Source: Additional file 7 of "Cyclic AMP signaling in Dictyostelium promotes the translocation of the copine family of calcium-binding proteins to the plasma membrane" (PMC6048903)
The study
The authors express five copines (CpnA, B, C, E and F), each tagged with GFP at one end or the other, in wild-type axenic Dictyostelium discoideum (strain NC4A2). They compare where the proteins sit in the cell and how they bind membranes and lipids.

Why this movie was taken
It is one of a set of live recordings, one per tagged copine plus GFP alone, of starved cells given cAMP, a natural signal that briefly raises calcium inside the cell. This one shows copine C with GFP at its C-terminus (green). Cells were starved for 1 h, pulsed with cAMP for 5 h, plated in buffer with caffeine (stops them making their own cAMP) and calcium, then stimulated globally with cAMP. Single panel, laser scanning confocal, 60× oil objective. One image every 3 s, 22 frames, played at 2 frames per second. No clock or scale bar is visible in the frames supplied; the frame at which cAMP was added is not marked.

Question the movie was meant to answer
Does the distribution of CpnC-GFP in the cell change after cAMP is added, and if so when, where and for how long?

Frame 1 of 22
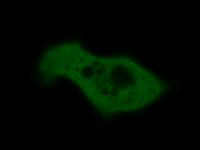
This single starved Dictyostelium amoeba holds CpnC-GFP dissolved in its cytosol. The tagged protein fills the cell body and the lobe at one end about evenly, with no brighter rim at the plasma membrane and none around the internal compartments.

Copines carry two C2 domains, which in many proteins bind acidic phospholipids once calcium is present, followed by an A domain thought to bind partner proteins. A copine can therefore wait in the cytosol and move to a membrane when calcium rises. Hours of cAMP pulses bring cells to the aggregation stage, when they carry cAMP receptors. In such cells, a calcium reporter showed cytosolic calcium peaking about 12 s after cAMP and returning to baseline within 50 s, by entry from outside (PMC13696953). Caffeine keeps the cell from making its own cAMP, so the added dose should act as one clean stimulus. The test is whether CpnC leaves the cytosol for a membrane, and how soon it returns.

The cell is elongated and bent, as a polarised, motile amoeba would be. Several rounded compartments exclude the protein: the largest is probably the nucleus or a vacuole, the smaller ones probably endosomes or contractile vacuole bladders. The companion recordings are described as taken every 3 s after stimulation, so cAMP has probably just been added, although no frame marks it. CpnC still looks as it would at rest.

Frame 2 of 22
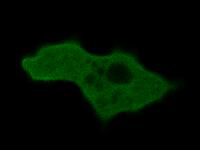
CpnC-GFP stays mostly cytosolic while the amoeba's whole outline becomes crisp, so this step says little yet about the membrane. The lobe's blurred end becomes a sharp front with a small blunt projection, which may be an actin-driven pseudopod. However, a corner of the body and a strand at the opposite end appear in the same frame, and the signal from the whole cell rises by nearly a third. A shift of the confocal plane toward a wider part of the cell probably explains much of the gain, so real advance of the front is uncertain. The matching recording of CpnC tagged at its other end opens with a similar jump.

Along the lobe's edges, CpnC-GFP is now slightly brighter than in the interior, most clearly at the tip and along the lower side. A rise in calcium that lets the C2 domains bind acidic lipids would produce this, but so would the sharper edge, so one frame cannot settle it. The membranes of the internal compartments show no clear enrichment.

The opposite end tapers to a faint thin strand, probably a retraction fibre at the rear, which would support a polarised cell. The excluded compartments have shifted and the largest looks rounder, as expected when cytoplasm flows or the plane cuts them differently.

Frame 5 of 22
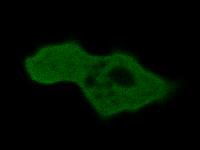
Over these 9 s CpnC-GFP stays in the cytosol, and the rim suspected in frame 2 does not develop. The lobe's edge is no brighter overall, its lower margin keeps at most a faint excess, and the compartment membranes show no lasting enrichment. That favours sharper focus or a thicker edge over calcium-driven binding for the earlier hint: if C2 domains were docking, the rim should have strengthened and spread.

The amoeba has stopped extending its front. The small projection is drawn back within 3 s and the tip stays blunt, while the lobe's lower side bulges outward, so protrusion has probably shifted sideways as actin at the old tip disassembled. Global cAMP is known to make these cells briefly stop and round up, but a single withdrawn pseudopod is also routine, and the cell remains elongated.

Small excluded compartments sharpen, fade and move between frames, and the largest shifts and flattens into a tilted oval. Cytoplasmic flow, or vesicles moving through the confocal plane, would explain this; contractile vacuole filling and emptying is possible.

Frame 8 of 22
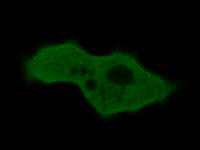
CpnC-GFP remains mostly cytosolic through these 9 s, but a faint excess begins to build along the body's lower edge. There the plasma membrane rises from about 10% to about 20% above the cytosol just inside it, while the lobe's upper margin does the opposite and the compartment membranes stay unmarked. The excess is local and the edge there also sharpens, so it is at most the start of weak calcium-driven docking.

A strong response would already be obvious. In the companion recording of CpnC tagged at its N-terminus, by this frame a rim surrounds the cell at nearly twice the interior level and the cytosol has lost about a fifth of its signal. Because those companion recordings were started after stimulation, cAMP has probably reached this cell too, although nothing here marks it. Either this cell's calcium rise is small or late, or this version of CpnC binds weakly.

The amoeba holds its elongated shape, with its main body almost stationary, so there is no rounding that would mark a cAMP response. The lobe's lower side has stopped bulging. By frame 8 a faint, soft fringe extends beyond the tip, perhaps a thin new protrusion or a tip lifting out of focus.

Inside, traffic continues. Small compartments regroup near the neck, two now lie at the lobe's base, and one beside them becomes sharply round. They are probably endosomes or contractile vacuole bladders carried by flow or motors, though filling or a focus change could also explain the sharper one.

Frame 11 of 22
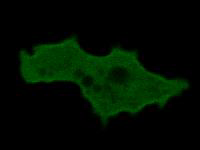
CpnC-GFP gains a little more at the plasma membrane, mainly along the body's lower edge, while most of it remains cytosolic. In frames 9 and 10 that edge reaches nearly 30% above the neighbouring cytosol although the large compartment keeps its size, so the confocal plane had not obviously moved. This favours weak docking there, perhaps by C2 domains. By frame 11 a thin, patchy excess also follows the lobe's lower edge and tip, but there is no continuous rim and the compartment membranes stay unmarked.

The amoeba shows more of its thin margin at both ends. The soft fringe at the lobe's tip fills in over 6 to 9 s to become a broad, hooked front, probably an actin-driven pseudopod. The opposite end fills out into a blunt tongue, so my earlier retraction-fibre reading there now looks doubtful; it may be a thin protrusion.

By frame 11, short spikes stand out at several corners of the cell. They could be filopodia or membrane held at adhesion sites. Their sudden joint appearance, with crisper edges and a smaller, blurred large compartment, suggests that the confocal plane now lies nearer the substrate, so cell spreading may be overstated and the patchy excess in frame 11 may partly reflect the sharper edge.

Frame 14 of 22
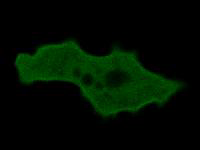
CpnC-GFP spreads thinly along more of the plasma membrane while most of it stays in the cytosol. By frame 14 nearly half of the cell outline is more than 25% brighter than the cytosol inside it, up from about a third in frame 12, most clearly along the lobe's margins and the body's lower edge. The outline is about equally sharp in all three frames, and the large compartment is widening again, so a plane moving closer to the substrate does not easily explain the gain. Weak calcium-driven docking becomes the better reading, though an edge effect is not excluded. The compartments still have no rim, which points to the plasma membrane rather than all membranes.

The amoeba remodels its front. The hook at the lobe's tip first persists as the small compartments beside it disappear from view. It then swings outward as a narrow projection while the margin below draws in, and within 3 s it fills into a broad, rounded knob. Actin-driven extension with cytoplasm flowing in behind it probably explains this.

The opposite end narrows from a blunt tongue to a faint point and the long spike on the body's lower side shrinks away, so that end may be a retracting rear after all. The cell has not rounded up.

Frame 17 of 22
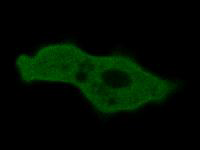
CpnC-GFP holds its weak excess at the plasma membrane through frame 16, then drops back sharply in frame 17. About 40 to 50% of the outline stays more than 25% above the cytosol in frames 15 and 16, while the spikes shrink and the large compartment keeps widening, so the excess does not simply follow the height of the section. In frame 17 it falls all round the cell within 3 s, but the body's lower edge keeps part of it. The compartments never gain a rim.

Release of weakly bound CpnC as calcium falls could produce this. However, the edges blur and the large compartment widens in the same frame, so a rise of the confocal plane probably makes the fall look more abrupt than it is.

The amoeba barely advances: its front knob stays in place for all 9 s. Its corners soften abruptly in frame 17, but faint haze remains where they projected, so they have probably left the focal plane, and this is not clear cAMP-induced rounding.

The large compartment becomes a sharp, wider oval, more likely cut nearer its middle than swollen. Small compartments keep shifting around the neck, one shows inside the lobe in frame 15 only, and one appears near the body's lower edge in frame 17, consistent with continuing vesicle traffic.

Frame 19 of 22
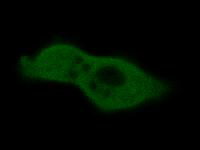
CpnC-GFP is back in the cytosol over these 6 s. The remaining excess along the body's lower edge goes by frame 19, the lobe's upper margin keeps only a trace, and no compartment gains a rim. Release from the plasma membrane would fit, because after cAMP, calcium in such cells returns to baseline within about 50 s (PMC13696953). It cannot be separated from focus here: both thin ends of the amoeba dim and blur together in frame 19 while the large compartment stays broad, so the confocal section probably now lies higher in the cell, where a softer edge would hide a faint rim.

The front knob fades mostly between frames 18 and 19. It may be retracting, but the simultaneous fading of the opposite end makes a focus change more likely. The cell stays elongated, without cAMP-like rounding.

Small compartments line up across the neck in frame 18, then appear as separate vesicles there and beside the large compartment in frame 19, so vesicle traffic probably continues. The large compartment tilts and becomes rounder without emptying, which gives no sign of contractile vacuole discharge.

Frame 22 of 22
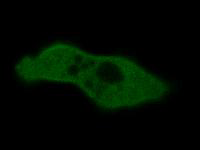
CpnC-GFP ends the movie as it began, almost wholly cytosolic. Faint edge brightness remains on the lobe's upper margin and on the body's lower side near the neck in frames 21 and 22, but it is patchy, the rest of the body's edge has none, and no compartment has a rim. Over about 63 s this cell therefore shows no strong or lasting move of CpnC to membranes. The weak excess built up in the middle of the movie has gone, as a brief, partial docking at the plasma membrane would, although the softer edges of these sections would also hide it. Too little CpnC moved for a clear loss from the cytosol, and the result does not prove insensitivity to calcium.

The amoeba's front reappears as a faint, rounded knob in frame 20, slightly further out, then fills with cytosol by frame 22. Modest actin-driven extension is likely, although the opposite end also fills in by frame 22, so focus again contributes. This return makes retraction in frame 19 less likely.

The neck compartments blur together in frame 20, then separate into distinct round vesicles by frame 22, so they probably only overlapped rather than fused. The large compartment narrows slightly without emptying.

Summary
Copines carry two C2 domains that can bind acidic membrane lipids when calcium rises, so a cAMP-evoked calcium pulse could pull CpnC from the cytosol to a membrane and release it as calcium falls. In this amoeba, CpnC-GFP stayed mostly cytosolic throughout about 63 s and was excluded from one large compartment and several small ones. A faint edge excess was suspected at 3 s (frame 2) but did not spread. From about 21–27 s (frames 8–10) a weak excess grew along the body's lower edge, before any obvious change in the section. It covered nearly half of the outline at about 39–45 s (frames 14–16), dropped sharply at 48 s (frame 17) and was almost gone by 54 s (frame 19). The confocal plane probably lay nearer the substrate in frames 11–16, which sharpened the edge, but the excess kept growing while the spikes shrank and the large compartment widened again. Focus therefore probably exaggerates the change without explaining all of it.

The cell stayed elongated. The apparent leap of its front between the first two frames is largely a change of section; afterwards the front advanced only slightly, at about 24–39 s, remodelling into a hook and a rounded knob, probably by actin-driven protrusion. Small compartments kept moving around the neck.

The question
The movie answers this partly. CpnC-GFP shows no strong or lasting redistribution. It does show a weak, partial excess at the plasma membrane, with none around compartments, from about 24 to 48 s and highest at 39–45 s. At its peak the typical edge was about 25% brighter than the interior, and the body's lower edge nearly 40%. In the companion movies, GFP alone stayed within about 8% over its whole outline, CpnB-GFP reached about 27%, and CpnC tagged at the N-terminus nearly doubled while its cytosol lost about a quarter of its signal. The excess is therefore above the control and near the weakest companion response examined, but far below the other CpnC fusion. A brief, weak docking is the more likely reading, held with low to moderate confidence because focus changed as well and the cytosol showed no clear loss. The tag's position or this cell's own calcium rise could explain the difference between the two fusions. The companion recordings are described as starting after stimulation, so these times probably count from about the time cAMP was added, but no frame marks it and no calcium reporter confirms that this cell responded. One cell cannot show that CpnC-GFP is insensitive to calcium.

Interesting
1. The large compartment excludes CpnC-GFP and never empties. It may be the nucleus, implying that the fusion protein does not readily enter it, or a stable vacuole. Confidence in exclusion is high, in identity low. A nuclear marker such as histone-RFP would decide.

2. The large compartment and its small neighbours end nearer the lobe than they began, while the opposite end of the cell lies in nearly the same place in frames 1 and 22, after seeming to extend and draw back in between. Cytoplasm or motors may carry organelles forward before the rear retracts. Confidence is moderate for the shift, low for the cause. Tracking labelled organelles in z-stacks, with and without myosin II or microtubules, would test this.

3. Several corners bear short spikes in frame 11 but look soft in frame 17. They may be basal filopodia or membrane held at adhesion sites that persist below the section. Confidence is low to moderate. TIRF or interference reflection imaging with actin and adhesion markers would separate these, and a membrane marker in the same cell would show how much of the edge excess is real docking.

